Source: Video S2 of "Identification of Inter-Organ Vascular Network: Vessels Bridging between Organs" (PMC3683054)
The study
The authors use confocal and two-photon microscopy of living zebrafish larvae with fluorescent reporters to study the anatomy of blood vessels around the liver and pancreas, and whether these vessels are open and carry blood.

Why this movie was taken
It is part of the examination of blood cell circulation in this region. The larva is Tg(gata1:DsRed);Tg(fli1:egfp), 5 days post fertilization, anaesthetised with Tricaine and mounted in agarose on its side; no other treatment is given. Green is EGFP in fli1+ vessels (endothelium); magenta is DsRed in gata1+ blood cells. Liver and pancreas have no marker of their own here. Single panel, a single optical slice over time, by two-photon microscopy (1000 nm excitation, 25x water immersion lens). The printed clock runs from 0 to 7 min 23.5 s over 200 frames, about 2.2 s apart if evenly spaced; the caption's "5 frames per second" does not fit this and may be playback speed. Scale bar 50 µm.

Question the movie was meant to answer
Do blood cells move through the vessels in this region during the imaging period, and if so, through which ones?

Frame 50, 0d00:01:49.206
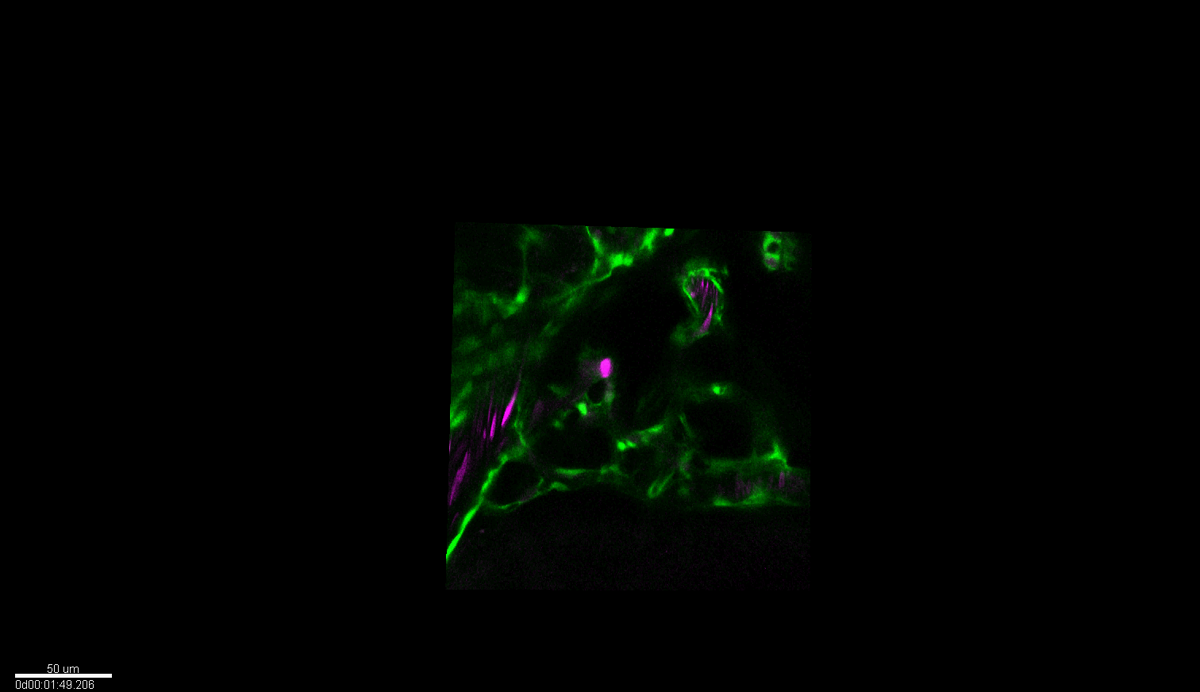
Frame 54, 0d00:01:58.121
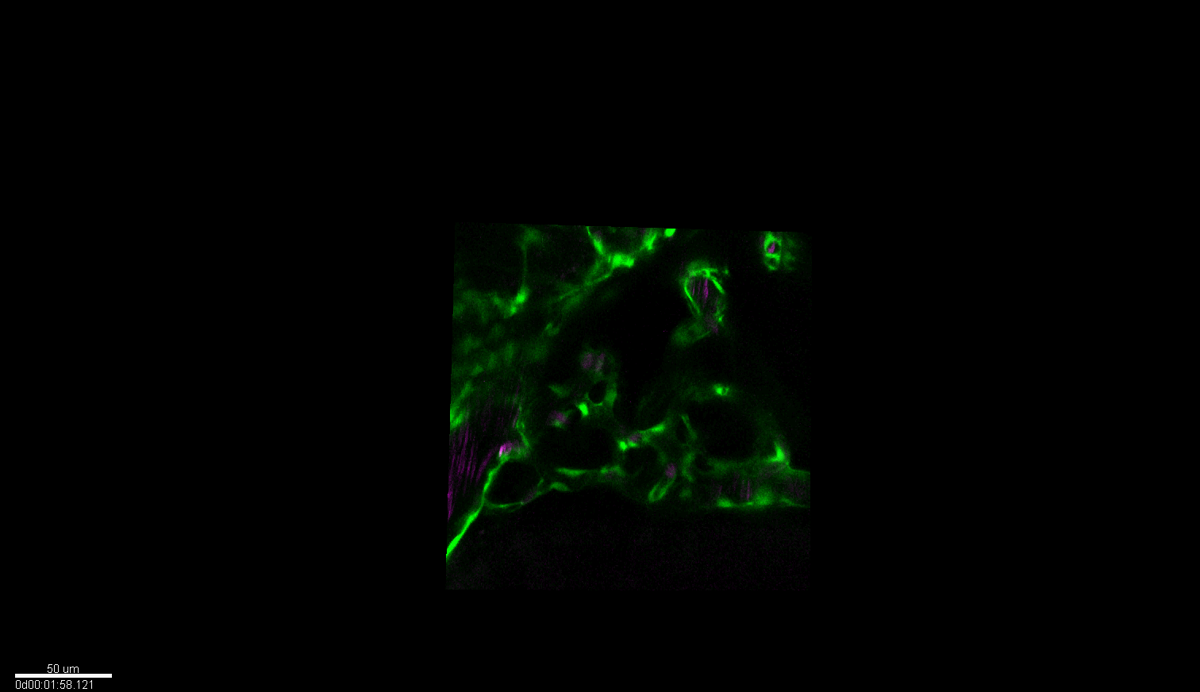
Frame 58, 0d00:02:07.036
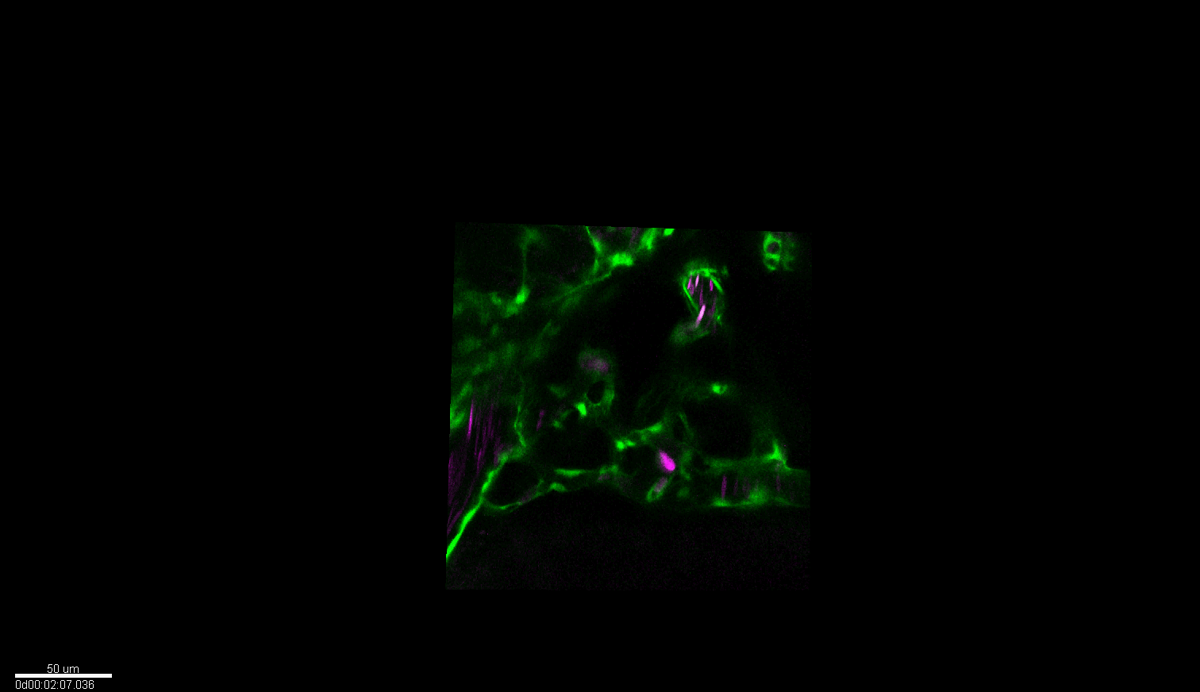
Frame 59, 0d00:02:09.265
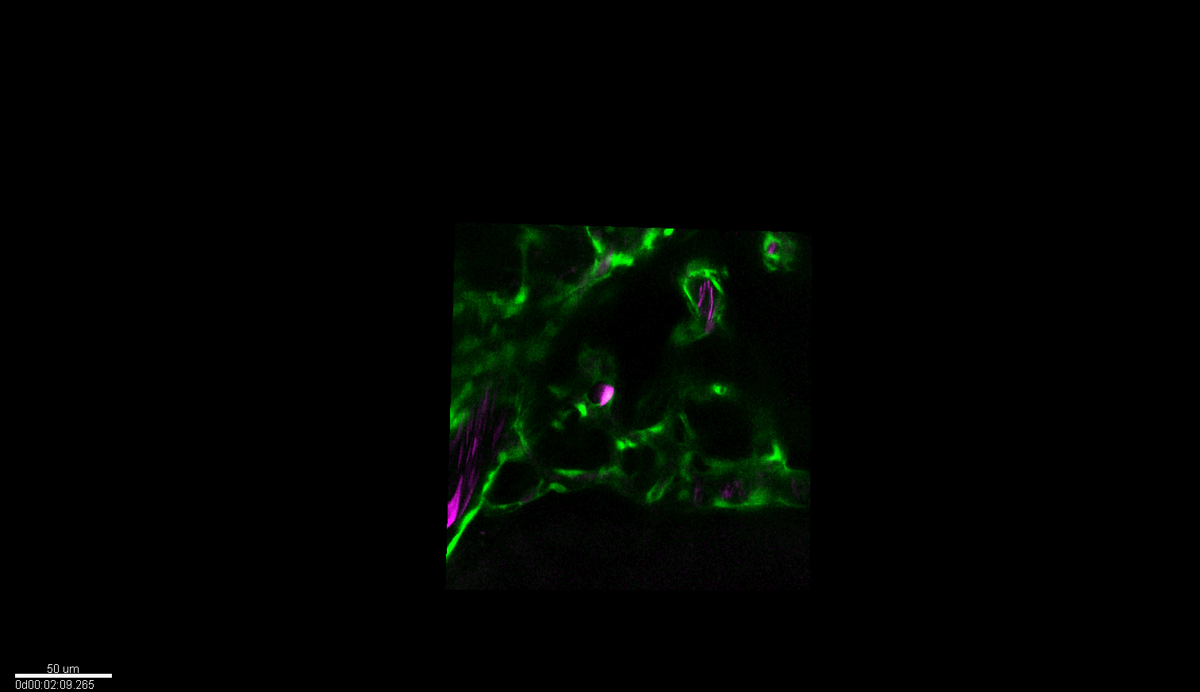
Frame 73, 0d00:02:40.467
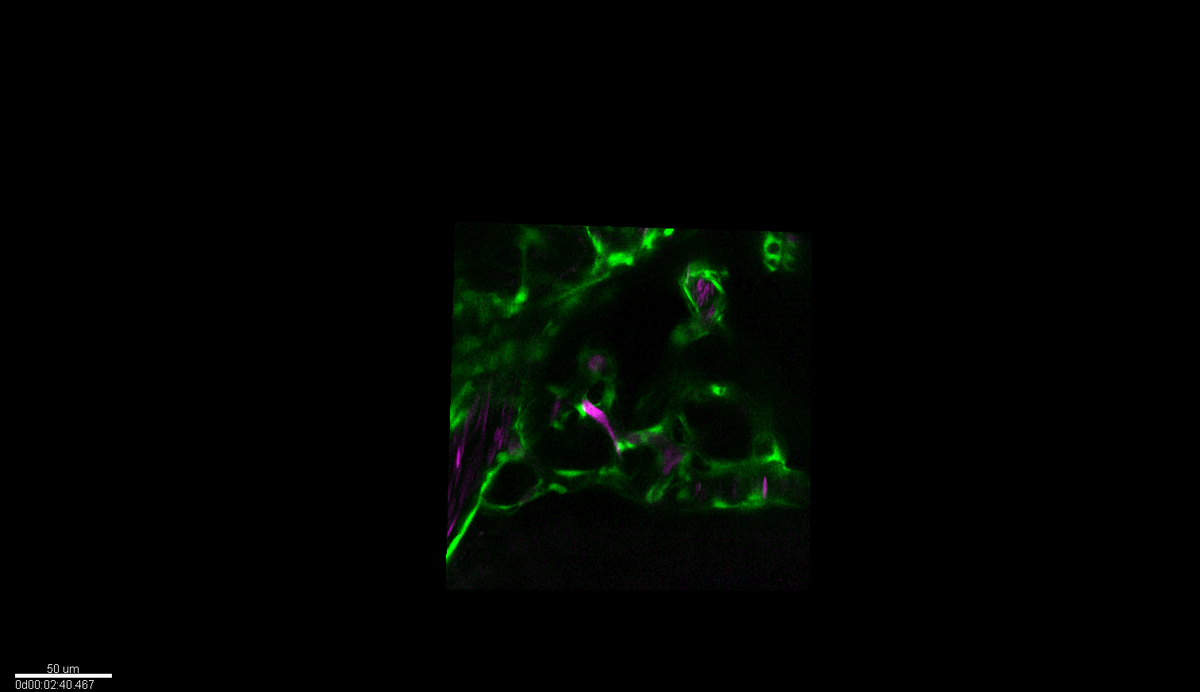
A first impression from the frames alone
Some circulating cells seem to carry EGFP-channel signal as well as DsRed, while others carry only DsRed. Several moving bodies appear pale or whitish, with signal in both channels, while other bodies of similar or greater brightness show DsRed alone. In frame 80 the pale body crosses a gap where resting EGFP is weak, and in frames 46 and 148 pale streaks lie in the left vessel, whose lumen otherwise has little EGFP. The body using the same gap in frame 73 is mostly DsRed-only, which argues against simple bleed-through. Fli1 is known to be active in some blood lineages as well as in endothelium, so a double-positive subset (thrombocytes, or young cells keeping EGFP from an endothelial or progenitor stage) is possible. Autofluorescent cells, or wall EGFP lying in the same pixels, could also explain part of this.

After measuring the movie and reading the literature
Some flowing blood cells glow green and red
In one young zebrafish whose vessel walls are labelled green and blood cells red, 75 of 816 snapshots of flowing red bodies (9%) in one large vessel also carried a green signal too strong for ordinary red-to-green spill; where that green comes from was not tested.

The fish carries EGFP in fli1+ endothelium and DsRed in gata1+ blood cells. The authors used the movie to show which liver-pancreas vessels carry blood. The question here is whether some flowing cells are themselves green. The tests that would name the source, single-transgenic fish and spectra, cannot be run on these files, so only the observation is settled.

The cleanest place to look is the wide left vessel, whose lumen is dark in green. Bodies picked by red alone were scored for green above the local temporal median. Of 816 snapshots, 75 stood well above the red-scaled floor; none of the same pixels exceeded +10 levels when no red body was there. The floor, green about 3% of red, caps ordinary bleed-through; the 75 have a median ratio of 0.21. At matched, unsaturated red, 25 of 193 were double-positive and 154 red-only. Red and green coincide in position and shape, and both kinds of body occur in the same frames. Other vessels gave 64 of 627 by a looser rule.

The first reader's best comparison holds. In one narrow gap, the body at frame 80 has a ratio of 0.55 with green tracking red; the brighter body at frame 73 has 0.04.

Some measurements cut the other way. The green fraction rises with red brightness, many double-positives include saturated pixels, and large lower-right bodies were 0 of 33 positive. A sign-flipped control proved uninformative because the background sits at the display floor. Few bodies are convincingly green with little red (6 of 111).

What the green is remains inferred. EGFP made in, or left over in, some blood cells is the simplest reading, since fli1 and gata1 are both expressed on the zebrafish path to thrombocytes. DsRed-family proteins can also contain green-emitting chromophores, so young red cells might look green with no EGFP. I put these at about 58% and 25%. Narrower streaks hint at smaller cells, but three other size tests were null.

No other movie contains gata1:DsRed, so a second fish is untested. The source text treats the colours as exclusive labels, yet Figure 4 prints both gap frames, one magenta and one pale, without comment. I found no paper counting this subset, but did not reach the original line papers. What is left as new is a count in one larva, with a practical warning: in this movie, green is not always vessel wall.

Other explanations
1. Green-emitting DsRed in young cells. For: DsRed-family tetramers can contain green chromophores; predicts a continuum of ratios and needs no EGFP; the few weak-red bodies fit it as well as they fit EGFP. Against: in mature wild-type DsRed the green species passes energy to red, leaving little green. Its excitation at 1000 nm and the DsRed variant used are not known to me. Untested. About 25%.
2. Autofluorescence, or cells that took up EGFP. For: signal in both channels. Against: nothing seen favours it. Untested. About 8%.
3. Bleed-through or saturation. For: green-positive fraction rises with red, and 45 of 75 have some saturated core pixels. Against: 25 vs 154 at the same unsaturated red; frame 73 is brighter red with almost no green. About 3%.
4. Wall EGFP, motion or drift. For: near-wall and bright-wall ratios are noisy or negative, so frame 6 and some weak-red bodies are unreliable singly. Against: no pixel exceeded +10 when its red body was absent. The sign-flipped control does not count. About 3%.
5. Chance overlap of a red and a green-only cell. Against: r=0.89, zero median shift. About 3%.

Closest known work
Nearest opened: PMC4742565 (passages): single-cell RNA-seq of zebrafish thrombocyte commitment; fli1 is distributed with tal1/lmo2/meis1, and gata1a is on in all but the earliest cluster. Same: makes a gata1+/fli1+ state plausible. Differs: kidney and circulating cd41:EGFP cells, transcripts rather than a double reporter; fli1:GFP+ kidney cells are treated as endothelial. Left as new: only a count of green-carrying gata1:DsRed+ bodies in the circulation of one 5 dpf larva.
PMC12010910 (opened, passages): cites fli1a in haematopoietic progenitors; says cells co-expressing endothelial and blood markers have not been seen in vivo at later stages except haemogenic endothelium; RBCs largely fli1b-negative early. Differs: fli1b, earlier stage.
PMC3145975 (opened, passages): GATA1 and FLI1 binding in human megakaryocytes; no reporter imaging.
PMC2678115 (opened, passages): green chromophores in DsRed variants; supports the rival.
PMC3857185 (opened, passages): same double-transgenic combination, cells tracked as red; no green subset in the passages read.
PMC5003831 (abstract only): gfi1aa-driven GFP in primitive erythrocytes and haemogenic endothelium; another reporter.
Nine searches found no quantified fli1:EGFP+ gata1:DsRed+ circulating subset. The original reporter-line papers were not reached, so an earlier remark cannot be excluded.

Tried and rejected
First crop missed most of the picture; its numbers are discarded and redone in checks. Whole-frame G/R ranking rejected as the main test: near-wall ratios are noisy. Sign-flipped green detection withdrawn as a control, because the dark floor makes large negative changes impossible. "Green-only" cells as a separate class: not claimed, since only 6 of 111 green-led bodies have dR below 10 and some are near walls. Size as a discriminator: one positive sub-pixel width test against three null ones. A check stopped on a script error and was completed in a check.

